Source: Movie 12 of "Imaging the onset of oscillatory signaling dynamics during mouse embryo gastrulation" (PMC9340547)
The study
The authors culture living mouse embryos on a light-sheet microscope from gastrulation to early somite stages and follow a reporter of the Notch target gene Lfng, a segmentation clock gene, in the mesoderm.

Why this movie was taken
It shows where reporter intensity was measured. An untreated LuVeLu embryo (cyan, fluorescent Venus-based Lfng reporter) was imaged from its distal end, from the early bud stage according to the caption (the related figure says no allantois bud stage). Maximum intensity projections: posterior view on top, side view below. Left, reporter alone; right, same views with the line of interest overlaid. This computed line follows the curved mesoderm surface from a proximal midline point to a distal end on each side; its end points were marked by hand in key frames and interpolated. Its colours are not explained; they may encode distance along the line. The line is an overlay, not fluorescence. Frames 10 min apart; clock in h:min, with negative times before a reference point chosen by the authors. Scale bar 200 µm.

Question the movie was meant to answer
How does reporter intensity vary over time and position along the mesoderm, as the embryo grows?

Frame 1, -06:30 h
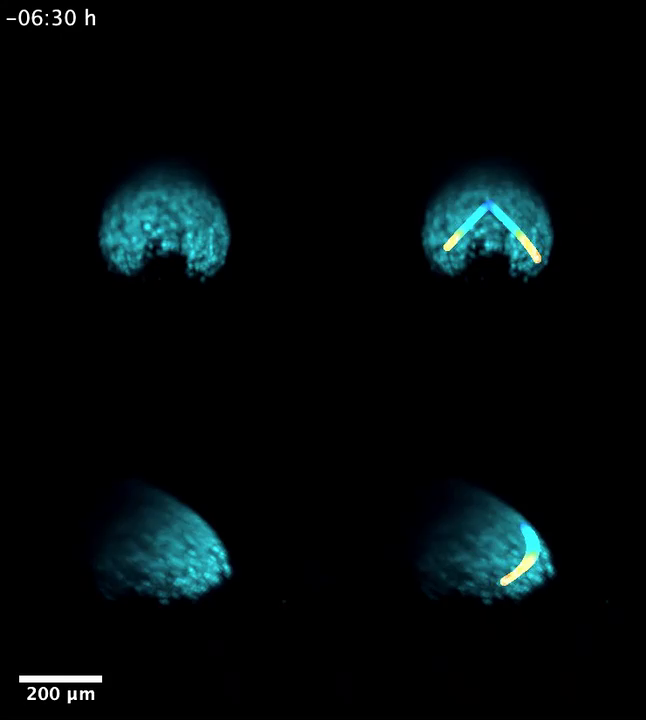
The embryo is still a cup at this stage. An inner epiblast feeds cells through the posterior primitive streak, where they undergo an epithelial-to-mesenchymal transition and spread as two mesodermal wings between epiblast and outer endoderm. In later presomitic mesoderm, Notch signalling and negative feedback make Lfng transcription pulse roughly every two hours in mice, and the phase shifts between neighbouring cells sweep as waves that help time somite formation. LuVeLu drives a short-lived Venus from Lfng regulatory sequence, so its brightness follows recent Lfng activity with a lag for translation and fluorophore maturation. The experiment asks when and where along the mesoderm this activity rises and falls, sampling from the proximal midline down each wing.

At −06:30 the mesoderm already expresses the reporter broadly, as a grainy sheet about 300 µm wide in which many cells or small groups differ in brightness. Signal spans the posterior side and both flanks but leaves a distal midline notch, probably the node and anterior streak region, where reporter expression is low. The side view shows the strongest signal posterior-distally; the proximal fade may partly reflect depth, since imaging is from the distal end. No somites or discrete stripes are visible, and one frame cannot show whether cells are oscillating.

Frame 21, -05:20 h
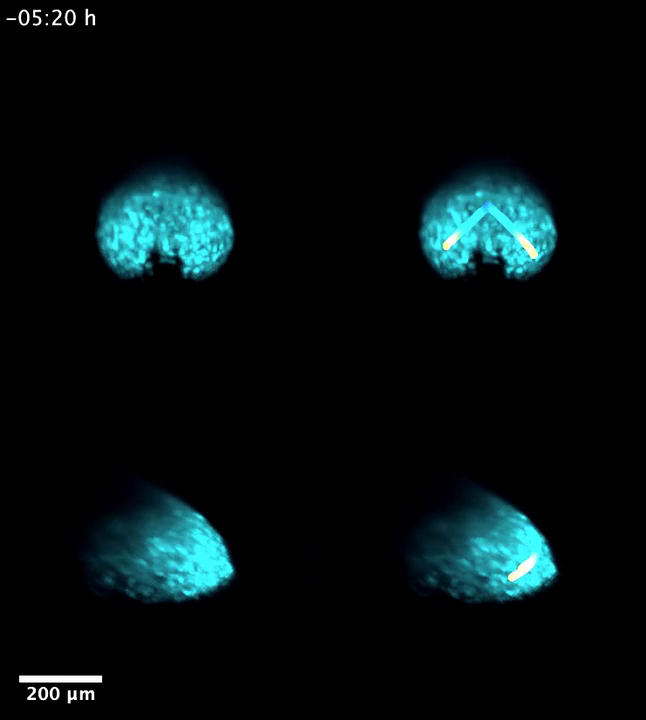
Mesodermal cells on both flanks raise their Lfng reporter together, so Lfng activity has probably increased across much of the tissue rather than in a few isolated cells. Venus climbs from the first frame, fastest at the start, and total signal is more than half as high again by −05:20. Cells beside the distal notch roughly double and both wings gain about 60%. The central sheet gains only about a third, and the most proximal cells stop brightening near −05:30. The left and right wings rise at about the same time, and no narrow band sweeps along either one.

The sheet widens only by about 5%, so new cells alone are unlikely to explain the gain. A shared pulse of Lfng transcription would fit, with Venus lagging behind it, but so would a steady increase as the mesoderm matures; only a later fall would favour a pulse. Notch need not be the driver: other movies of this study still show a broad, bright LuVeLu phase at the early bud stage in embryos treated with the Notch inhibitor DAPT or lacking RBPj. Brightness still differs from cell to cell, so any synchrony is loose.

The dark distal midline gap narrows slightly, either because labelled cells move closer to it or because cells at its edge turn the reporter on.

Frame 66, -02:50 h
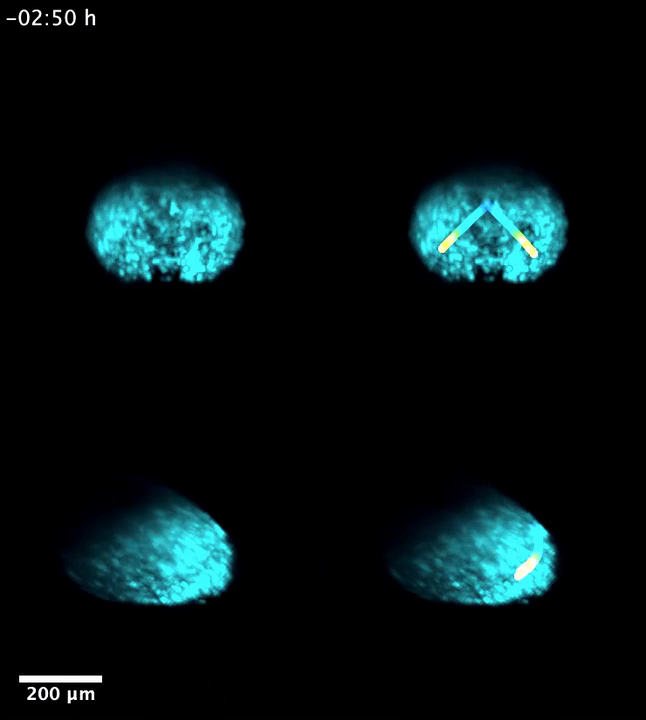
The mesoderm stops brightening as one sheet and passes its peak at different times by region. The proximal sheet is already past its maximum, and central posterior cells, over or beside the streak, peak at about −05:00 to −04:40 and then dim in patches. The lateral wings keep climbing by roughly a fifth and peak between about −03:50 and −03:20. Cells flanking the distal notch are still near their maximum at −02:50, most strongly in a cluster on one side.

This local fall weakens the idea of a purely steady rise. Central cells may be leaving a phase of Lfng transcription, with Venus decaying, or newly ingressed cells with little reporter may be replacing them. The peak is therefore delayed from the proximal and central sheet toward the wings and distal cells, spread over about two hours. That is a broad gradient in timing rather than a travelling stripe, and near-saturated display blurs the exact peak times in the wings.

Meanwhile the sheet widens by about 15% and reporter extends farther anteriorly along the flank, consistent with growth and wing migration. The distal notch becomes shallower as positive cells come to occupy its margins.

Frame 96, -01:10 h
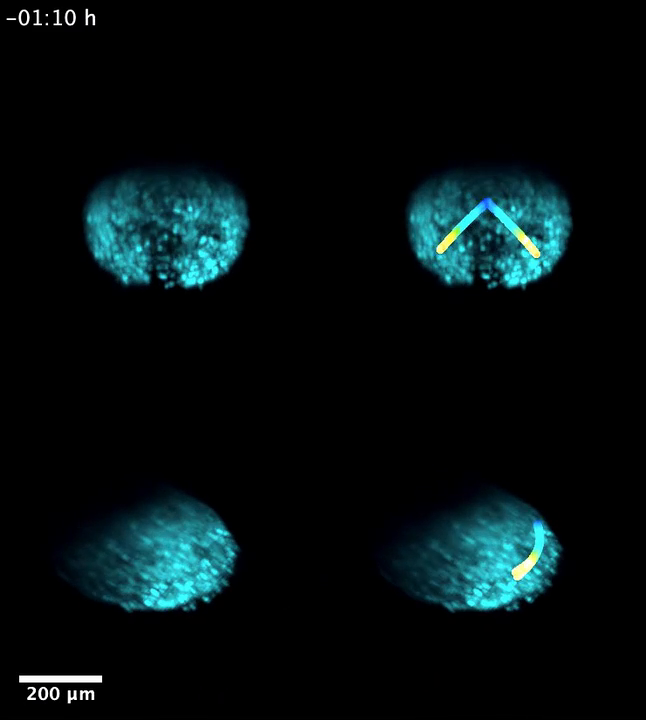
Mesodermal cells across the sheet now lose Lfng reporter, so the earlier rise is followed by a tissue-wide fall. The central posterior cells fall most, by nearly half, and by −01:30 to −01:10 both wings and the proximal sheet are clearly dimmer, the wings by about a quarter. Cells beside the distal midline hold Venus longest, especially on the side that was already brightest, so the wings are not perfectly matched. Isolated bright cells remain within the dim centre.

This favours a transient pulse of Lfng transcription that is shutting off, with existing Venus decaying, over a steady rise. Rise and fall together take about five hours, slower than a typical later clock cycle. A similar broad signal also fades in DAPT-treated and Rbpj-null embryos of the same study, so this pulse probably does not need canonical Notch signalling and may be under different control from the clock. Bleaching may contribute, though it would not readily explain the centre-first order or the persistent bright cells. No travelling stripe is evident.

The sheet widens by only about 4%, too little for dilution by growth alone to explain the loss. The distal gap, still holding scattered bright cells, becomes hard to separate from the dim centre, probably because bordering cells lose reporter or move away.

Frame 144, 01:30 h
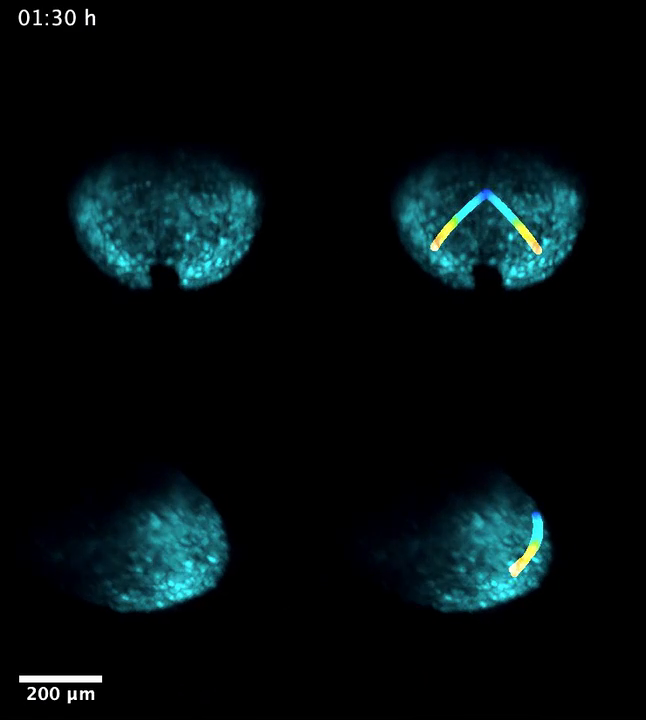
Mesodermal cells end the first fall and then pass through a second, much shorter rise in Lfng reporter. Venus reaches a low between about −00:30 and 00:10. The central posterior sheet then brightens by about half, peaking near 00:50, and falls almost all the way back by 01:30. The wings gain only about 5 to 10%, peaking near 01:10, and cells beside the distal midline gain roughly 20%, peaking between about 01:10 and 01:30. The peak therefore moves from the central sheet toward the wings and distal cells within about half an hour, which is how a first, shallow wave of clock activity would look; a single cycle cannot establish rhythm. Bleaching could not produce the gain.

After this rise, cells of the lateral and distal wings keep more reporter than the centre. The distal midline becomes a sharply bounded, reporter-negative gap about 60 µm wide. Its scattered bright cells vanish by about 00:10, having lost Venus or moved out, and positive cells border it proximally soon after. It probably marks the organising node, whose cells are not paraxial mesoderm.

The sheet widens by about 15%, consistent with growth and lateral spreading.

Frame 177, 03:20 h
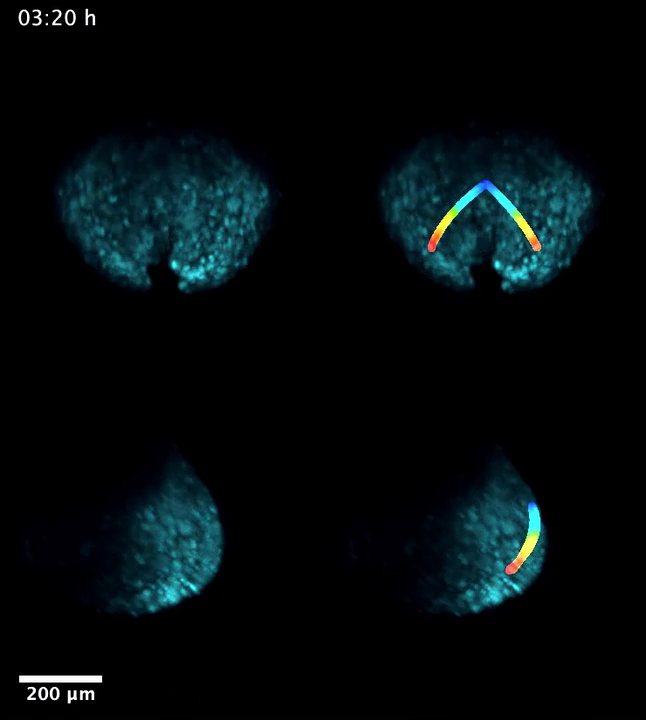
Mesodermal cells of the posterior sheet brighten and dim once more while the wings lose Lfng reporter overall. The central and proximal sheet is lowest near 01:50 to 02:00. Venus then rises by about 20 to 40%, peaks at about 02:40 to 03:10, and is falling again by 03:20. This second small crest follows the first, seen near 00:40 to 00:50, by a little over two hours, close to the two-hour clock period of later mouse embryos (PMC4299275), so recurrent clock activity is now the likelier reading, with Venus trailing transcription.

The lateral wings and anterior flank decline throughout, by roughly a third to a half, with at most a pause near 03:00 to 03:15. Posterior-distal cells beside the midline gap stay brightest. Bleaching could add to the loss, but not to the posterior rise.

The two sides differ: one cluster bordering the gap stays bright to 03:20, while its counterpart dims. This could be a real phase difference or a slight embryo tilt, and it is not evidence of left-right patterning.

The sheet widens by about 12% and extends proximally, consistent with growth. The gap persists and tapers proximally, as might be expected if it marks the node and adjoining streak.

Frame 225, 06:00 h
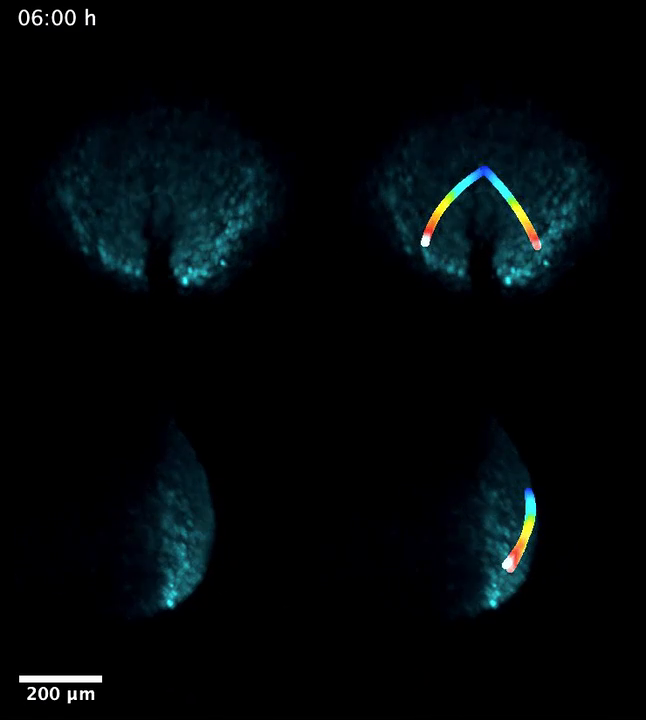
Mesodermal cells now retain most Lfng reporter in an arc along each wing, while the posterior sheet behind it goes through another wave. The sheet falls until about 04:20, when the arc, running from beside the midline gap up the lateral flank, stands out; it is clearest at 04:40 to 05:00. Venus in the sheet then rises by roughly 20 to 35%. The crest passes proximal cells at about 05:15 and cells nearer the arc at about 05:40, and proximal cells are dimming again by 06:00. This third small crest comes a little over two hours after the last and travels from posterior toward the arc, as clock waves do in later presomitic mesoderm.

In profile the arc is a proximo-distal band between dim posterior mesoderm and a faded anterior flank. It resembles the anterior presomitic stripe, where in later embryos oscillations slow before segmentation, and could be its forerunner. It first emerges mainly as its surroundings dim. Bleaching alone would produce neither the arc nor the renewed rise. One side remains brighter.

The sheet widens by about 9%. The midline gap lengthens proximally from roughly 100 to 180 µm, probably as axial midline tissue extends, although fading of bordering cells could contribute.

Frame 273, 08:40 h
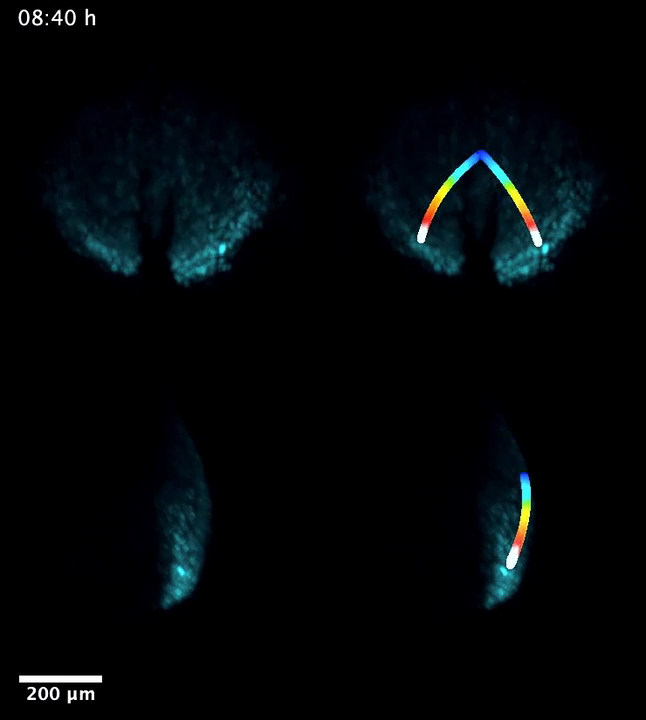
Mesodermal cells send another wave of Lfng reporter across the dim posterior sheet and into the band. After a low at about 06:30, Venus rises by some 20 to 35% in the proximal sheet, cresting at about 07:15. The crest then reaches successively more distal cells, at about 07:40 midway and 08:20 just behind the band, covering roughly 145 µm in a little over an hour. Both wings show it. The band is narrow and streaky around 07:00 to 07:40 and looks broader and more even near the midline gap by 08:40, as the wave arrives. Crests now recur about every 2.2 h, so clock oscillation is the best explanation. Neighbouring cells probably peak in sequence rather than carrying the signal by moving.

The band's front edge sharpens. Scattered cells on the anterior flank lose their remaining reporter, so in profile Venus ends abruptly there; Lfng transcription has probably shut off ahead of the band, perhaps as those cells mature or migrate out of view. The brightest cells beside the gap at 06:00 fade, and others farther up the same wing become brightest from about 07:40.

The labelled sheet hardly widens, although fading edges could hide growth. The midline gap remains reporter-negative distally, with a faint axial strip farther proximally, possibly streak tissue.

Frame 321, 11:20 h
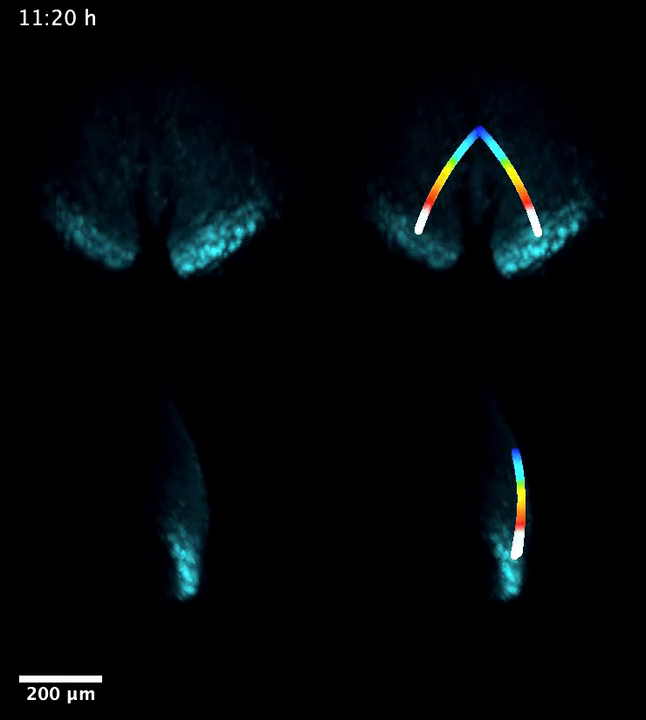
Mesodermal cells in the band raise Lfng reporter as successive clock waves reach it from behind. The previous wave condenses into a narrow, bright anterior stripe on both wings from about 09:00 to 10:00. Meanwhile a new, faint crest rises by about 40% in the proximal sheet at about 09:30 and travels distally. It crosses the first 70 µm or so in about 20 minutes, then takes most of an hour over the next 40 µm. As it arrives, from about 10:20 to 11:20, the band broadens on its posterior side, toward the midline gap, where cells brighten and fill in. Packing alone would be unlikely to produce this. The wave slows as it nears the band, as in later presomitic mesoderm, and each phase of activity joins the last from behind.

The proximal sheet is dim but not silent: it reaches a low at about 10:30 and is brightening again by 11:20. Each crest there is weaker than the last or equal to it, while the band brightens, so bleaching cannot explain the pattern.

In profile the distal part of the band shifts posteriorly by roughly 20 to 40 µm, and cells higher on the flank lose Venus, turning the arc into a straighter oblique band. Anterior cells may be leaving the Lfng-expressing state, although the band's rear edge shifts too. No somite boundary is visible.

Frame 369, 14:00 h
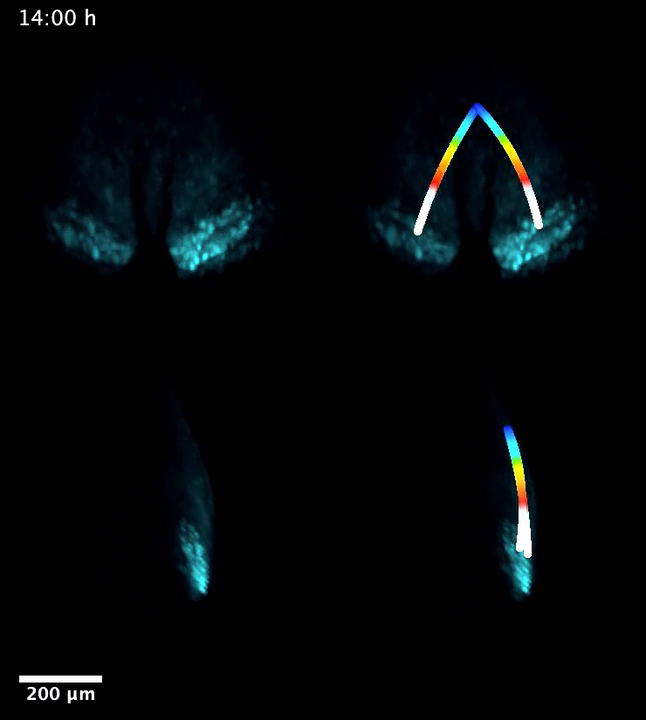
Mesodermal cells repeat the sequence: another Lfng wave starts in the proximal sheet and closes on the band from behind. The proximal crest passes at about 11:40, mid-sheet cells follow at about 12:00 to 12:20, and cells just behind the band brighten between about 13:00 and 13:40, later than a constant speed would predict. The broad band holds until about 12:10. By 12:40 to 13:00 Venus is concentrated in a narrower stripe on each wing as neighbouring cells dim. From 13:30 to 14:00 a second row of cells lights up behind it, clearest on the brighter wing, where a dim line separates the two rows. The proximal sheet crests again at about 13:50, so crests there keep recurring about every 2.2 h. This is how later presomitic mesoderm adds one clock phase behind another before segmentation.

In profile the front edge of the distal band shifts posteriorly by roughly 30 µm. The rear edge moves nearly as far, so tilt or tissue movement may account for much of it, and loss of Lfng expression in anterior cells for the rest. No somite boundary is visible; a dim line in a reporter is not a boundary.

A faint axial strip between two dark lines becomes clearer and longer proximally, probably midline tissue elongating. One wing remains brighter.

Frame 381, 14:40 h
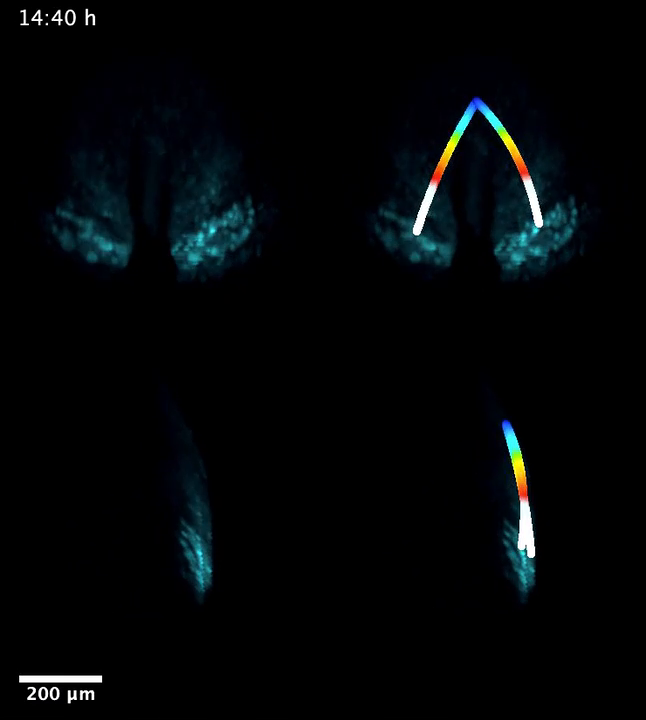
Mesodermal cells in the band lose Lfng reporter over these 40 minutes, so the latest phase in the band is now mainly falling. The distal cells beside the midline gap, brightest at 14:00, dim most, by more than a third in profile, while cells farther up the same wing and along the band's proximal edge keep more Venus. The signal becomes more even along the band. Lfng transcription has probably already dropped in the distal cells, with short-lived Venus decaying behind it.

Behind the band, the wave that crested most proximally at about 13:50 is probably moving on: proximal cells begin to dim, while cells some 70 µm nearer the band peak at about 14:10 to 14:20. The recording ends before it could reach the band. The opposite trends in band and sheet fit cells at different phases of one clock cycle and argue against bleaching alone.

Row-like breaks in the brighter wing from 14:30 suggest movement during the scan, so its patchiness and the last small changes are unreliable. No somite boundary is visible, and the midline gap and axial strip persist.

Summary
Newly ingressed mesoderm leaves the primitive streak and spreads as two wings, and short-lived Venus reports its Lfng activity with a delay. First comes one broad pulse: from −06:30 reporter rises across the sheet, peaks proximally and centrally by about −05:30 to −04:40 and in the wings near −03:30, then falls everywhere to a low around −00:20. Small waves follow. In the posterior sheet reporter crests at about 00:40, 03:00, 05:15, 07:20, 09:30, 11:40 and 13:50, roughly every 2.2 h and typically 20 to 50% above the preceding low. The crests pass from the proximal and central sheet toward the distal wings. From about 04:20 an arc on each wing keeps the most Venus. By 08:40 it is a band with a clean anterior limit, which broadens from behind and narrows as successive waves arrive (09:00 to 14:00); it is fading at 14:40. The labelled sheet widened until about 06:00, while the reporter-negative midline lengthened, probably as axial tissue extended. Overall, a broad pulse gives way to regular waves ending in an anterior band. I saw no somite boundary.

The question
Largely answered. Over time, reporter makes one five-hour pulse and then oscillates with a period near two hours on a falling baseline. Along the mesoderm, each crest appears first near the proximal midline and reaches the cells behind the band about one to two hours later in the later cycles, slowing as it approaches. From about 04:20 the mean level is low proximally and high distally. As the embryo grows, the line's projected length on each side roughly doubles, to about 350 µm, although its hand-marked ends contribute. Late on it crosses mostly the dim sheet, where the waves run, and reaches the bright band only near its ends. Depth, tilt, saturation near −04:00 and bleaching still limit comparisons of absolute brightness.

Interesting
First, the early pulse lasts about five hours and declines centre-first, unlike the two-hour waves after it. Other movies of this study still show a broad pulse that fades in DAPT-treated and Rbpj-null embryos, so it probably does not need canonical Notch signalling; in later mouse embryos clock waves do require Notch (PMC2739441). I am fairly sure of the pattern, but not of its driver. Blocking Wnt or FGF signalling while tracking nuclei would separate transcriptional control from cell replacement.

Second, regular waves are present hours before the anterior band is sharp, starting in tissue that looks almost silent by eye. I am confident of the period and direction from about 05:00, where both wings agree, and less so for the shallow first crests. Tracking cells while imaging Venus would show whether single cells oscillate as the wave passes. The band's distal front edge also shifts posteriorly by about 70 µm from 09:00 to 14:00, but its rear edge moves more than half as far, so tilt or tissue movement may account for much of it.

Third, one wing stayed brighter from about −02:50 until the end. Tilt or scattering could explain this, and the movie does not establish a biological left-right difference. Confidence is low. Several embryos imaged in opposite orientations, normalised to a ubiquitous nuclear reporter, would show whether the brighter side follows the embryo or the optics.

